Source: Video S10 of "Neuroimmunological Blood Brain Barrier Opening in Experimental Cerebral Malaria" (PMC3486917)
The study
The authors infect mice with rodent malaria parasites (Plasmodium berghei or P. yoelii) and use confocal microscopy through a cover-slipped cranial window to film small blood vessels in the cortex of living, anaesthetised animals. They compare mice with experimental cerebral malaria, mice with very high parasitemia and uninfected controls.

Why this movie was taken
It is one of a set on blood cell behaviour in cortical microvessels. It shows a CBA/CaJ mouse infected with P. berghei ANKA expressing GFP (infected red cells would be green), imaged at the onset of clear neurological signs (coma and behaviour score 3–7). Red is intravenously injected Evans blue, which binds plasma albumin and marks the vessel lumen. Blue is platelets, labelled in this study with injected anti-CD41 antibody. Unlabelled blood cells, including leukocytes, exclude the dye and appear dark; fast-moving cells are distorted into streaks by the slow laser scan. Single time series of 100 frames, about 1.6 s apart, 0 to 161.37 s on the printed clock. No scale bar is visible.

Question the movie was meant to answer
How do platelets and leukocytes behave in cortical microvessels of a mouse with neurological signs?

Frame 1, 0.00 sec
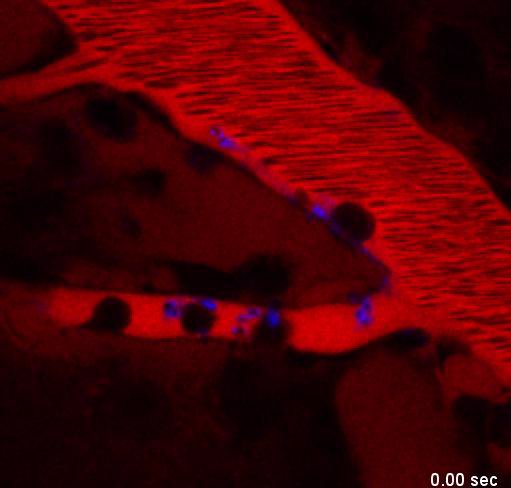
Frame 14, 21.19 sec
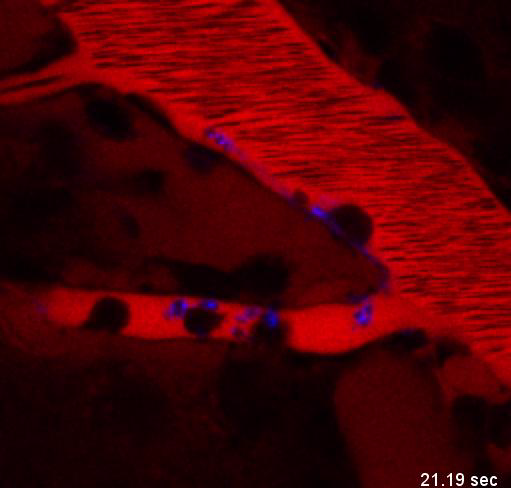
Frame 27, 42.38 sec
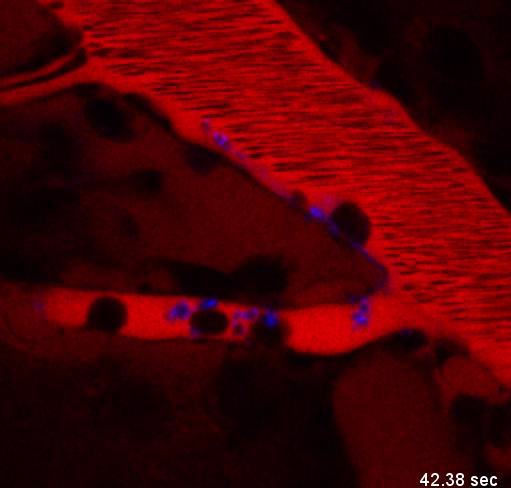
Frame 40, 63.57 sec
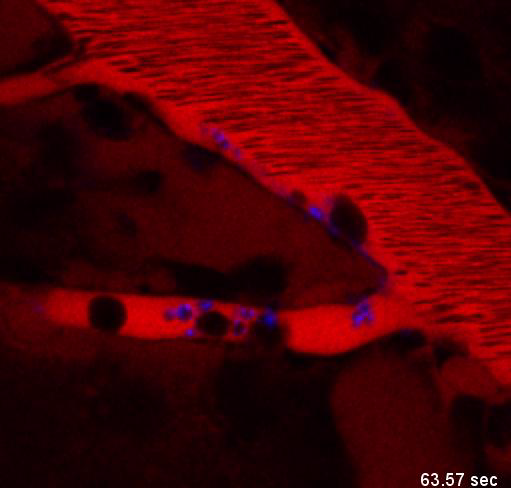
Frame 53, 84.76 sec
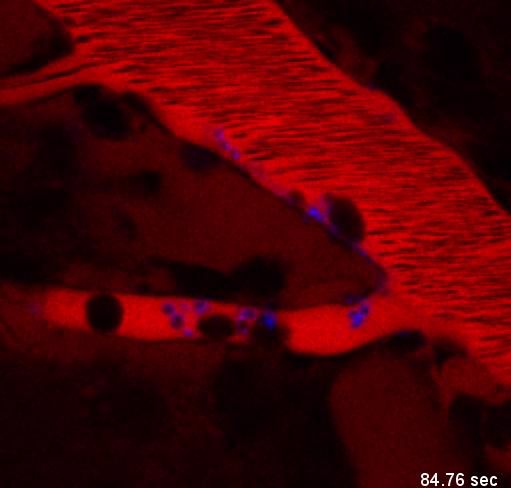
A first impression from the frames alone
Adhesion is confined to one wall, and that wall borders the tissue with the most Evans blue. Frames: every arrested leukocyte and CD41-positive platelet in the wide vessel sits on the wall facing the wedge of tissue between the two vessels. The opposite wall stays bare in the same plane and at the same dye brightness. The wedge carries clear Evans blue signal that outlines dark cell bodies, one with a tapering process, whereas tissue behind the bare wall is much darker. The notes mention dim tissue dye but not this asymmetry. Inference: adhesion and albumin leak may share a local patch of activated endothelium, or the wedge may simply be leaked into from both vessels. Out-of-focus light from two nearby vessels could also brighten the wedge, although the sharp cell silhouettes favour real interstitial dye.

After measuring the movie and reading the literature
One-sided platelet adhesion is mostly a focal-plane effect
In this diseased mouse's brain vessel the platelets seem to stick to only one wall, but a depth scan of the same spot shows platelets on the opposite wall a few micrometres away in depth, so the apparent link between sticking and the leakier side is not established.

The leak-adhesion link cannot be tested properly here: there is no dye time course, adhesion-molecule stain or near-wall flow speed, and only one vessel. What can be tested goes against confinement.

In experimental cerebral malaria, platelets and leukocytes stick to small brain venules, and plasma albumin leaks out. The first reader saw all adhesion in the wide vessel on the wall facing a red wedge of tissue, and proposed a shared patch of activated endothelium.

In the filmed plane this is what one sees. Half of the wedge-side wall carries platelet signal, the opposite wall none above the same threshold, and the tissue behind is 2.7 times redder (60 versus 23). The wedge red is steady and outlines cells sharply, so it is probably leaked dye; it rises away from the wall, then falls slightly. That it is extravascular is inferred.

Depth changes the picture. Video S11 is a z-stack of the same field (match 0.94). Platelets are on the opposite wall in 36 of 74 slices, mainly at 0-5.5 um, and nearly absent at 5.75-15 um, where the filmed plane falls (best match about 6-9 um). At 0-5 um that wall holds 28% of platelet pixels. Four of four faint spots on S10's 'bare' wall lie within 15 px of these platelets; only 3 of 61 shifted positions fit as well.

The proposed link to leak is not supported. Platelets do not follow dye along the wedge wall (rho -0.01). In Video S9, the one independent ECM field tested, platelets line both walls, with rho -0.07 and +0.31. Figure S5B shows a dye-filled corner at an arteriole fork without visible adherent cells there.

Measurements against my reading: the wedge side keeps a 2.6-fold excess at 0-5 um and more deeper, and I saw no leukocyte on the opposite wall. A bias in this one vessel may be real. Patchiness, slow flow at the junction, or local activation could each give it; none is tested. The dye may simply pool between two leaky vessels or mark a perivascular space.

The source paper reports focal platelets and venular leak; Fig. 10C shows platelets on both walls and Fig. 11 draws both. The nearest other paper, PMC4256476, ties platelet clusters to P-selectin patches and contrasts their focality with uniform leakage. I found no wall-by-wall scoring in what I read, but this movie is not evidence for such a link. Low score.

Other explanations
1) A shared patch of activated endothelium gives both adhesion and leak. For: vessel-scale coincidence in 1 field; wedge-side excess through depth; CD14 looks patchy on venules in Fig. S5A. Against: opposite-wall platelets, no fine-scale correlation in S10 and an inconsistent one in S9, dye-filled arteriole fork in Fig. S5B, and the 2014 paper's contrast of focal platelet arrest with uniform activation and leakage. About 10%.
2) Junction flow: slow flow or low shear at the confluence corner favours arrest, independently of leak. For: adhesion clusters near the tip and in the slow branch, more so deeper. Against: platelets also upstream and on the far wall; velocity untested. About 35% as a contributor; compatible with the best explanation.
3) Wedge red is out-of-focus light. For: bright lumen on both sides; the red is not monotonic (peak 72 at 40 px, 65 at 60 px), and the middle of a wedge gets light from both vessels. Against: sharp cell outlines, sd 3.8, rise away from the wall from 54 to 72. About 15% as main cause; on the opposite side red decays with distance, so some halo there is possible.
4) Wedge is a perivascular or leptomeningeal compartment that fills more easily. For: S14 and Fig. S5B show a similar red matrix with dark cells between vessels beside sharply dark masses; Figs S7B, S8A similar. Against: not labelled here; authors state they imaged cortex. About 45%, compatible with the best explanation.

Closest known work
Nearest: PMC4256476 (passages read), same group 2014. Platelet clusters colocalise with P-selectin patches on venules; platelet arrest is 'highly focal' in contrast to uniform endothelial activation and leakage; dye leaks on either side of the venule. Same: patchy arrest with leak. Differs: no wall-by-wall scoring in the passages read. What is left as new from this movie: nothing established; only an untested side bias in 1 vessel.
PMC3486917 (source, opened): same field; focal platelets, arrested leukocytes and venular leak; Fig. 10C contradicts confinement.
PMC4222339 (passages read): proposes that leakage precedes leukocyte arrest; no local spatial test seen.
PMC3118350 (not opened, search opening only): venular inflammation and leakage in PbA mice.
PMC6008471 (not opened, search opening only): adhesion maximal near the capillary-to-venule transition, with flow effects.
PMC10503216 (not opened, search opening only): ICAM-2 and diapedesis hotspots.

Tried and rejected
Wedge-wall blue versus local tissue red: no correlation. Same test in S9: inconsistent, with imperfect wall segmentation on the down side and autocorrelated positions. S11 for tissue dye behind both walls: rejected, background clipped (61-66% of red pixels exactly zero; the opposite box is 0), although residual wedge red survives. Splices or freezes: none, frame differences 4.3-5.0. Drift about 2 px; wedge bleaching negligible. First opposite-wall count in S11 excluded deep slices and was redone. First wall trace detoured round the adherent leukocyte and suggested a steady rise of wedge red with distance; a straight trace shows rise to 40 px then a mild fall, so that argument is weakened. The spot match is modest (3 of 61 shifts fit as well). Relative timing of S10 and S11 is unknown.

